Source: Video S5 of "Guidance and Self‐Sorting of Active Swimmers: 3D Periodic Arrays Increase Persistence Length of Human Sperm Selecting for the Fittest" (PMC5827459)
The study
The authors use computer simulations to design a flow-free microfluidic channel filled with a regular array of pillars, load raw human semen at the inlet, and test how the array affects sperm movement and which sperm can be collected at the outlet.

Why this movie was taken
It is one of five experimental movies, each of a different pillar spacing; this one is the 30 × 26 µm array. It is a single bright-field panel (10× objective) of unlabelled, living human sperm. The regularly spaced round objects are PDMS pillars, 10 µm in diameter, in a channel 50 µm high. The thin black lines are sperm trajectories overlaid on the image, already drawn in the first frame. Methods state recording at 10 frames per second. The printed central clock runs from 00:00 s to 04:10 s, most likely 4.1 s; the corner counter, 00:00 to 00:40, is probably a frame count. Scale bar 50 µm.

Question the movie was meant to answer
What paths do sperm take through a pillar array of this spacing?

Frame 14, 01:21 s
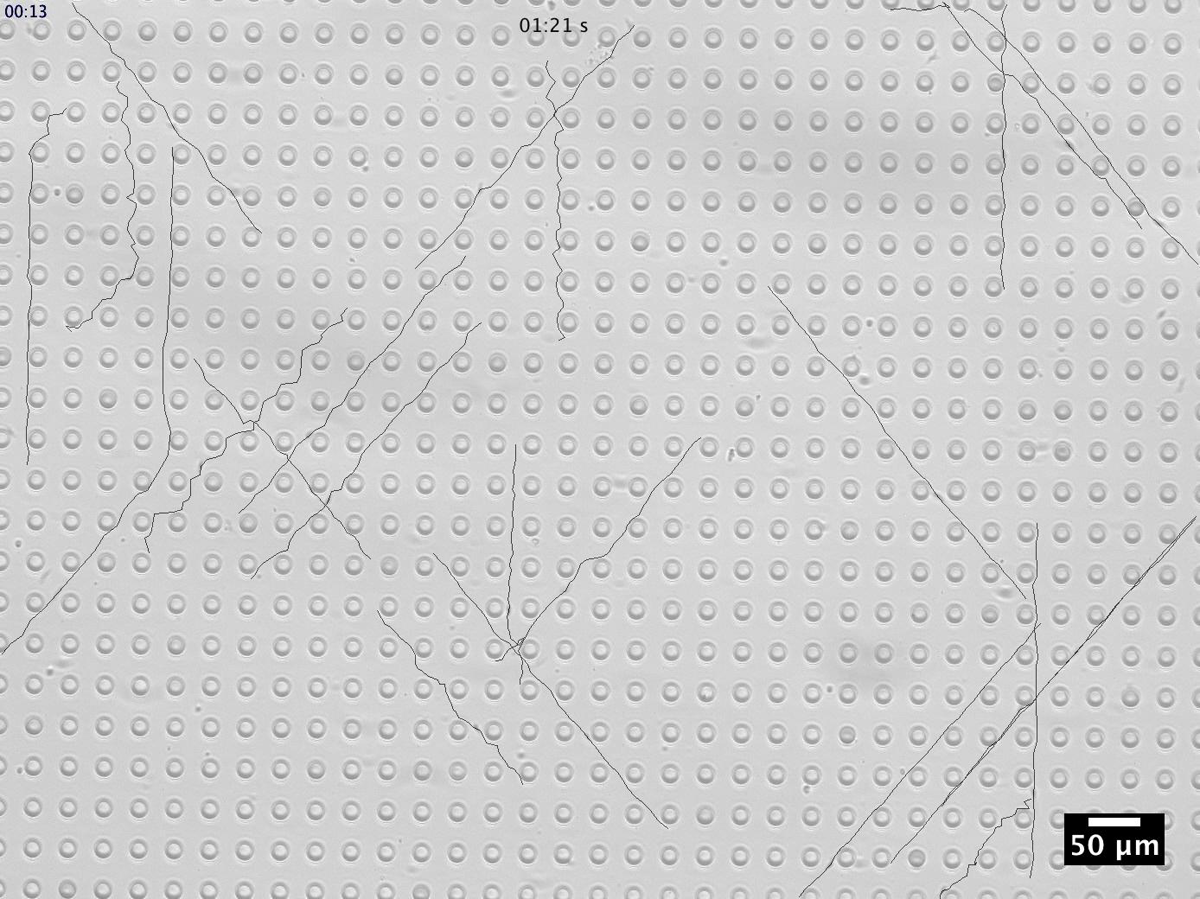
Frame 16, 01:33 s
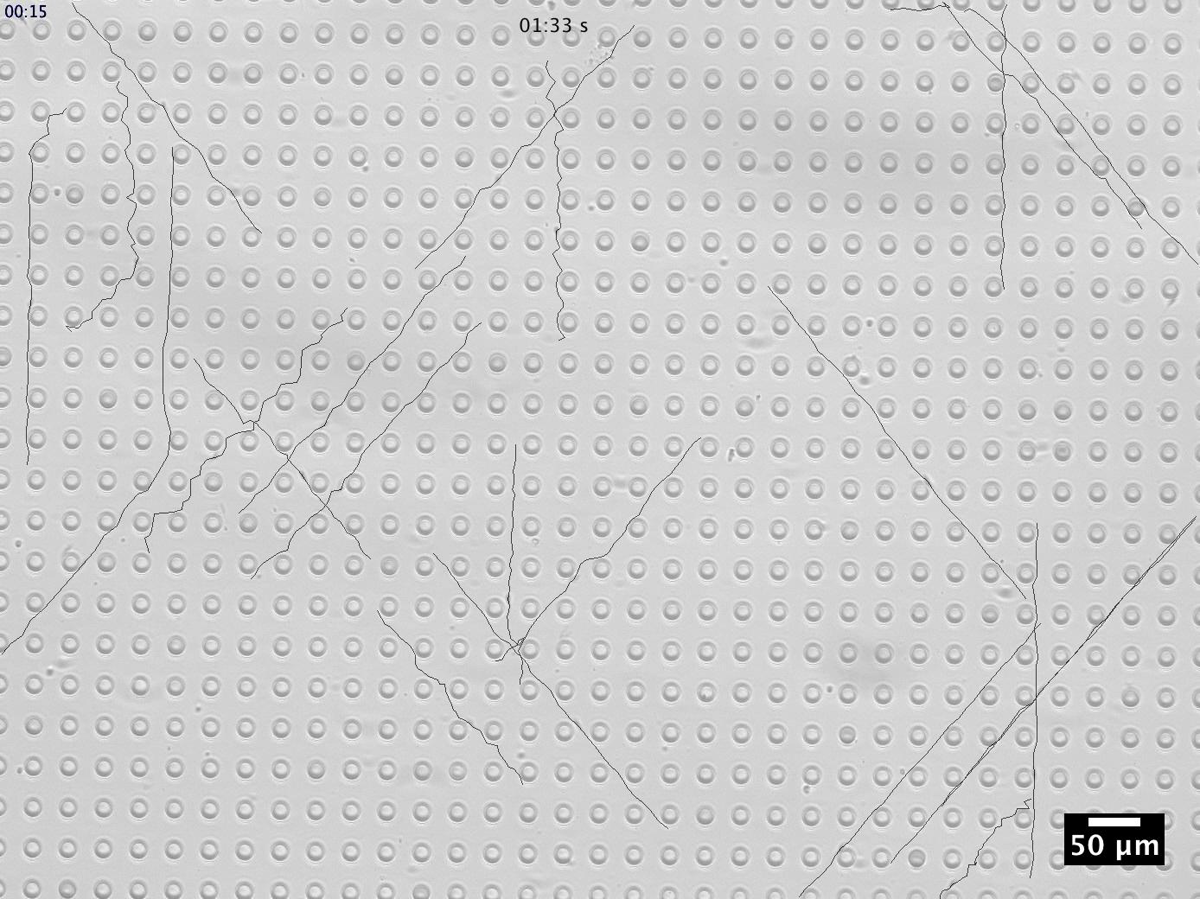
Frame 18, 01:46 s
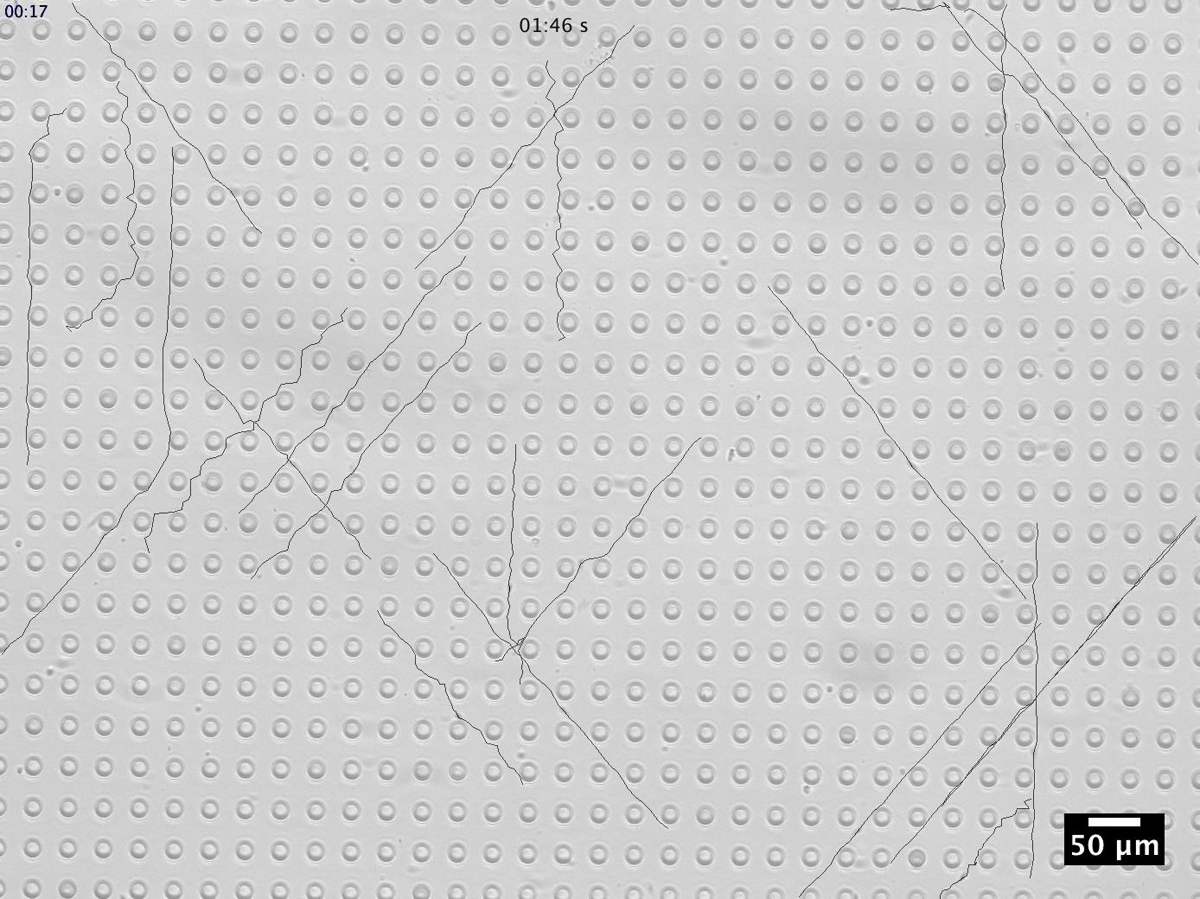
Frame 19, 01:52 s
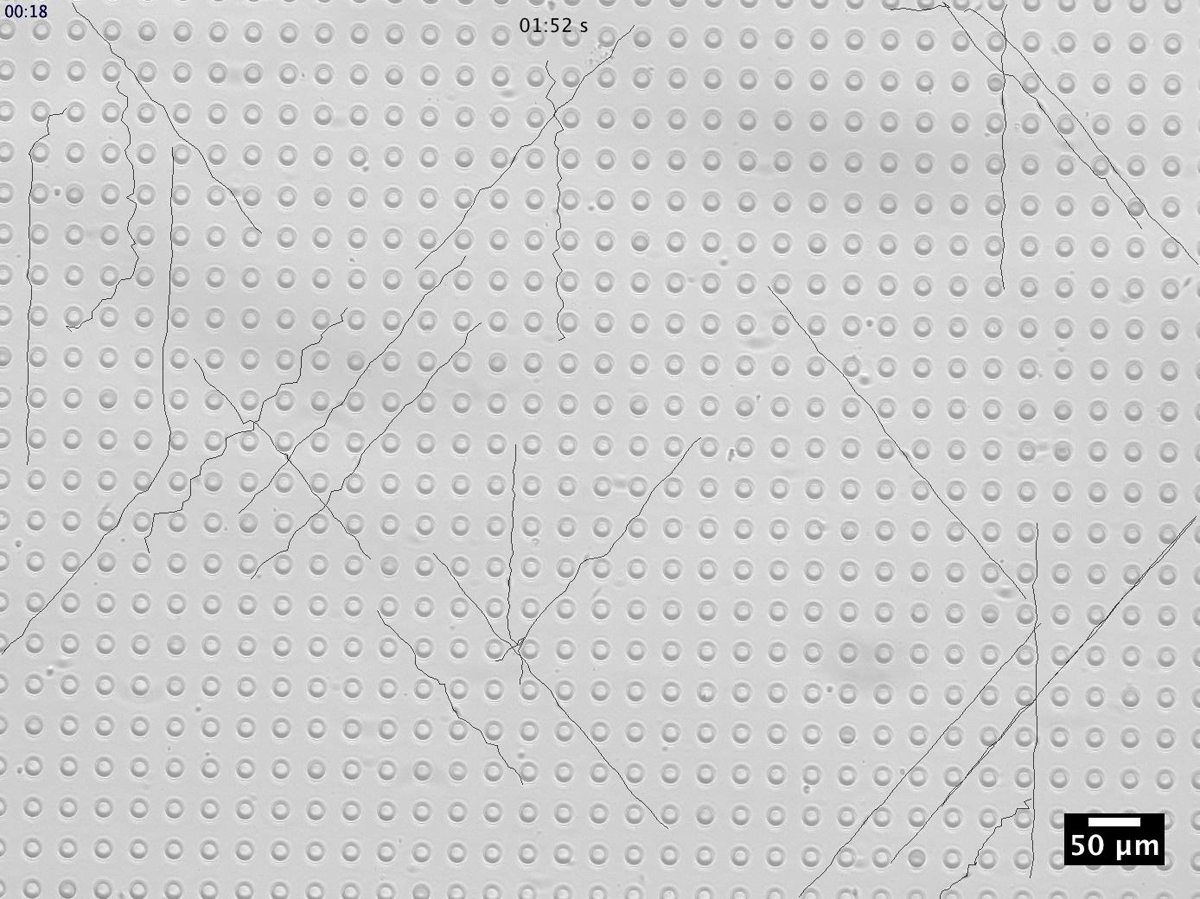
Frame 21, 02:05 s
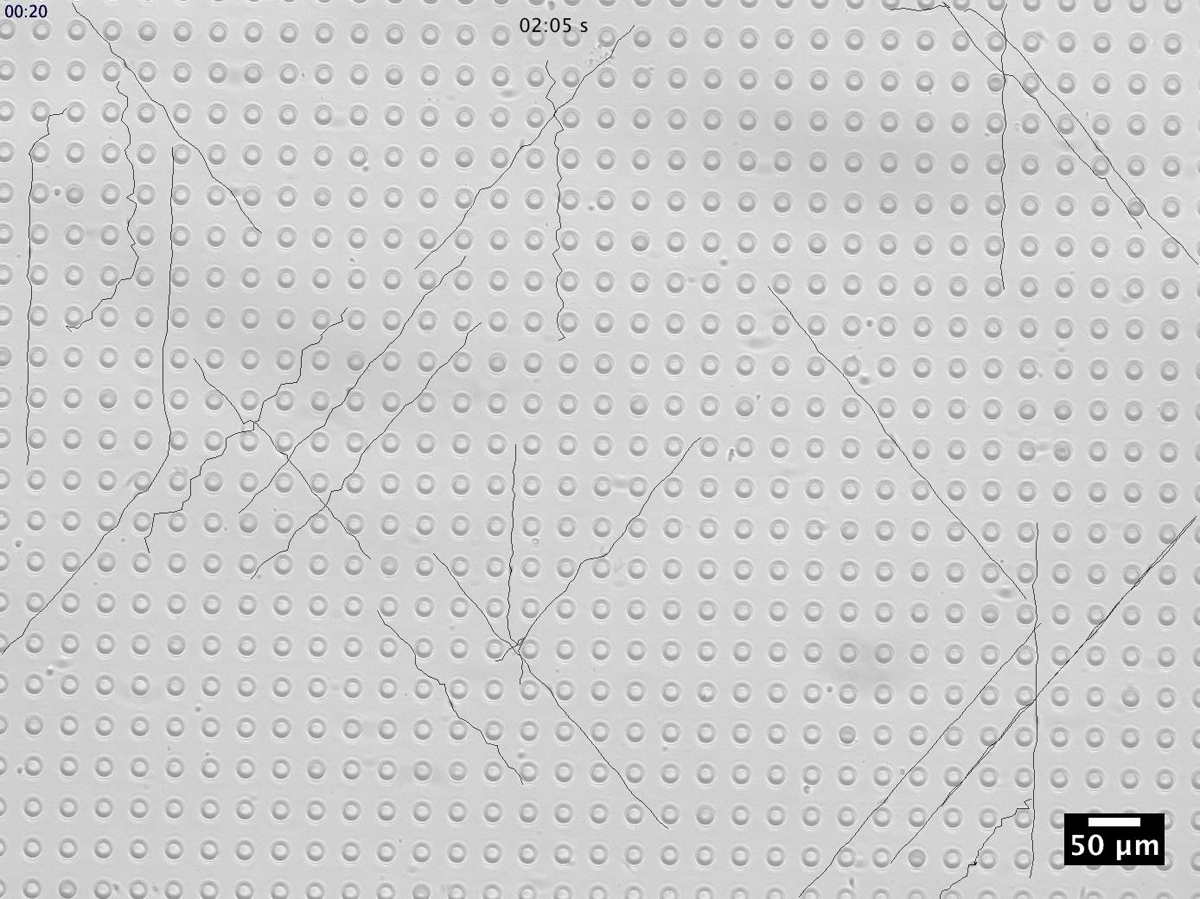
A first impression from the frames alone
All four lasting route changes at pillars turn the same way (anticlockwise as displayed). Seen in frames and tracks: the two sperm that switch from diagonal to lane were climbing up-right and became upright. The two that switch from diagonal to row were climbing up-left and flattened toward the left. All four are left (anticlockwise) turns. In a mirror-symmetric lattice, up-right and up-left swimmers should each be deflected either way, yet up-right cells went into lanes and up-left cells into rows. Established knowledge: human sperm beats and head rolling are chiral, and cells near a surface often circle with a preferred sense. Inference: the pillar may release a cell at a heading biased by its own turning sense, so the array could sort by chirality or by which wall (roof or floor) the cell follows. Four events are few. If each sense were equally likely, all four would agree about one time in eight, so this is a lead and not a result.

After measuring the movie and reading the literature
Sperm turns among pillars show no shared handedness
In one short movie the four sperm named as lastingly changing route among the pillars all turned left, but 93 comparable turns in three companion movies split 43 left to 50 right, so the one-sidedness is probably chance in a very small sample, although no second movie of the same spacing exists to test it.

The question is whether human sperm that change route in a pillar array do so with a fixed handedness. The decisive test, a second movie of this spacing with known image orientation and wall, is not available.

The observation holds. Fresh tracking from the pixels shows all 4 named route changes anticlockwise as displayed, 3 of them by automatic scoring and one by eye. In the doubtful case, a meeting of three sperm near frame 24, difference images show the lagging up-right swimmer emerging upright while the others keep their diagonals. Two further cells veer left weakly, making 6 of 6 by eye (p = 0.03, counted after looking). Strict scoring gives 3:0 (p = 0.25), loose scoring 9:4, and the median net heading change over 42 tracks is about zero.

A turning sense shared across movies is not supported. S1 yields no qualifying turn. S2, S3 and S4 together give 43 anticlockwise and 50 clockwise turns with 60 px arms and 77:88 with 40 px arms; leaving out turns near other cells changes little. Against this reading, the three movies differ at 60 px (14:24, 15:6, 14:20; p = 0.03), with S3 leaning as the main movie does; at 40 px they do not differ significantly (p = 0.11). Pooling may therefore hide opposite leanings. No single movie reaches p<0.05.

In S2 the sign follows the slant: 7 of 8 up-right climbers turn clockwise and 9 of 11 up-left climbers anticlockwise, as a mirror-symmetric lattice allows. S3 and S4 do not show this, so it is not a general rule.

Other causes were checked. Leftward flow is unlikely, as the two diagonals have similar speeds. The lattice is tilted by 0.7° and nearly orthogonal. The side of the nearest pillar predicts turn sense in S3 at 40 px (p = 0.008) but not at 60 px, not in S2, and with the opposite leaning in S4; steric deflection is possible for single turns but not established.

The paper does not score turn sense, nor do Figures 2a, 3a or 4d,e. Its simulated normal sperm leave mostly to one side in Figures 1f and S1, yet its tabulated rotation probabilities imply almost no net rotation for them (my calculation). The nearest opened result is handed sideways drift of human sperm in shear flow.

I infer a small-number coincidence (about 75%). A bias specific to this movie stays possible (about 8%). Only the turns and their counts are seen; every cause is untested.

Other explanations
1. Steric deflection by the side of the pillar met (about 40% for single turns, untested as a cause). For: the nearest pillar lies right of the path in 3 of 6 main-movie veers (three-cell and two bottom-edge turns); in S3 a pillar on the right gave 16 anticlockwise and 6 clockwise, on the left 8 and 17 (p = 0.008, 40 px). Against: no such relation in S3 at 60 px (p = 1), none in S2 (p = 1), the opposite leaning in S4 (p = 0.05); in two named turns the nearest pillar ahead is on the left and in one head-on.
2. A handedness specific to movie, wall, donor or spacing, from chiral beating (about 10%). For: 6 of 6 by eye, and differences among S2-S4 at 60 px; chiral beat of human sperm near walls and right-handed rolling in the illustrated cells of an optical-trap study. Against: no movie reaches p<0.05 alone; differences vanish at 40 px.
3. Leftward flow or drift (about 3%). Against: up-left and up-right swimmers have 10.1 and 11.7 px/frame, leftward ones no faster.
4. Tilted or skewed lattice (about 2%): tilt 0.7°, skew about 0.1°.
5. Cell-cell contact: can apply to the three-cell turn only (1 of 4).
6. Tracking swap: rejected for that turn.

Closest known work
Nearest opened: PMC4031982 (passages on chirality): human sperm under shear drift sideways because the beat is chiral; same cell and a handed bias, but it needs flow and has no pillars. What would be left as new is a handed turn at pillars without flow, and that is not shown here.
PMC5827459 (opened): the source; same arrays, straighter paths, circling bent-neck sperm; turn sense not measured.
PMC9790903 (opened, passages): rolling chirality of human sperm in an optical trap, with right-handed examples; not path turns.
PMC5680276 (abstract only): human sperm steer by second harmonics of the beat; no obstacles.
PMC10873462 (abstract only): chiral active particles in disk lattices, simulated and with grass seeds; same idea, not sperm.
PMC6336149 (abstract only): circle swimmers among disordered obstacles, theory.
PMC4448824 (abstract only): sperm scattering by a microchannel step, model.

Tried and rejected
Using the drawn lines as data: rejected, since they are a static overlay present from frame 1, and the far-left lane line joins two different cells at about (30,150).
First automatic scoring without re-joining broken tracks found one main-movie turn; re-joining recovered three of the four named.
Excluding x>1100 and turns within 18 px of another cell left 57:69 and 31:40 in S2-S4.
Leftward flow: none seen. The first run on the other movies did not finish and was repeated with a faster background.
A mirror-symmetric rule for all arrays: rejected, since only S2 shows it.
Turns in the other movies were scored by program and not each checked by eye; missed links should not favour one sign.

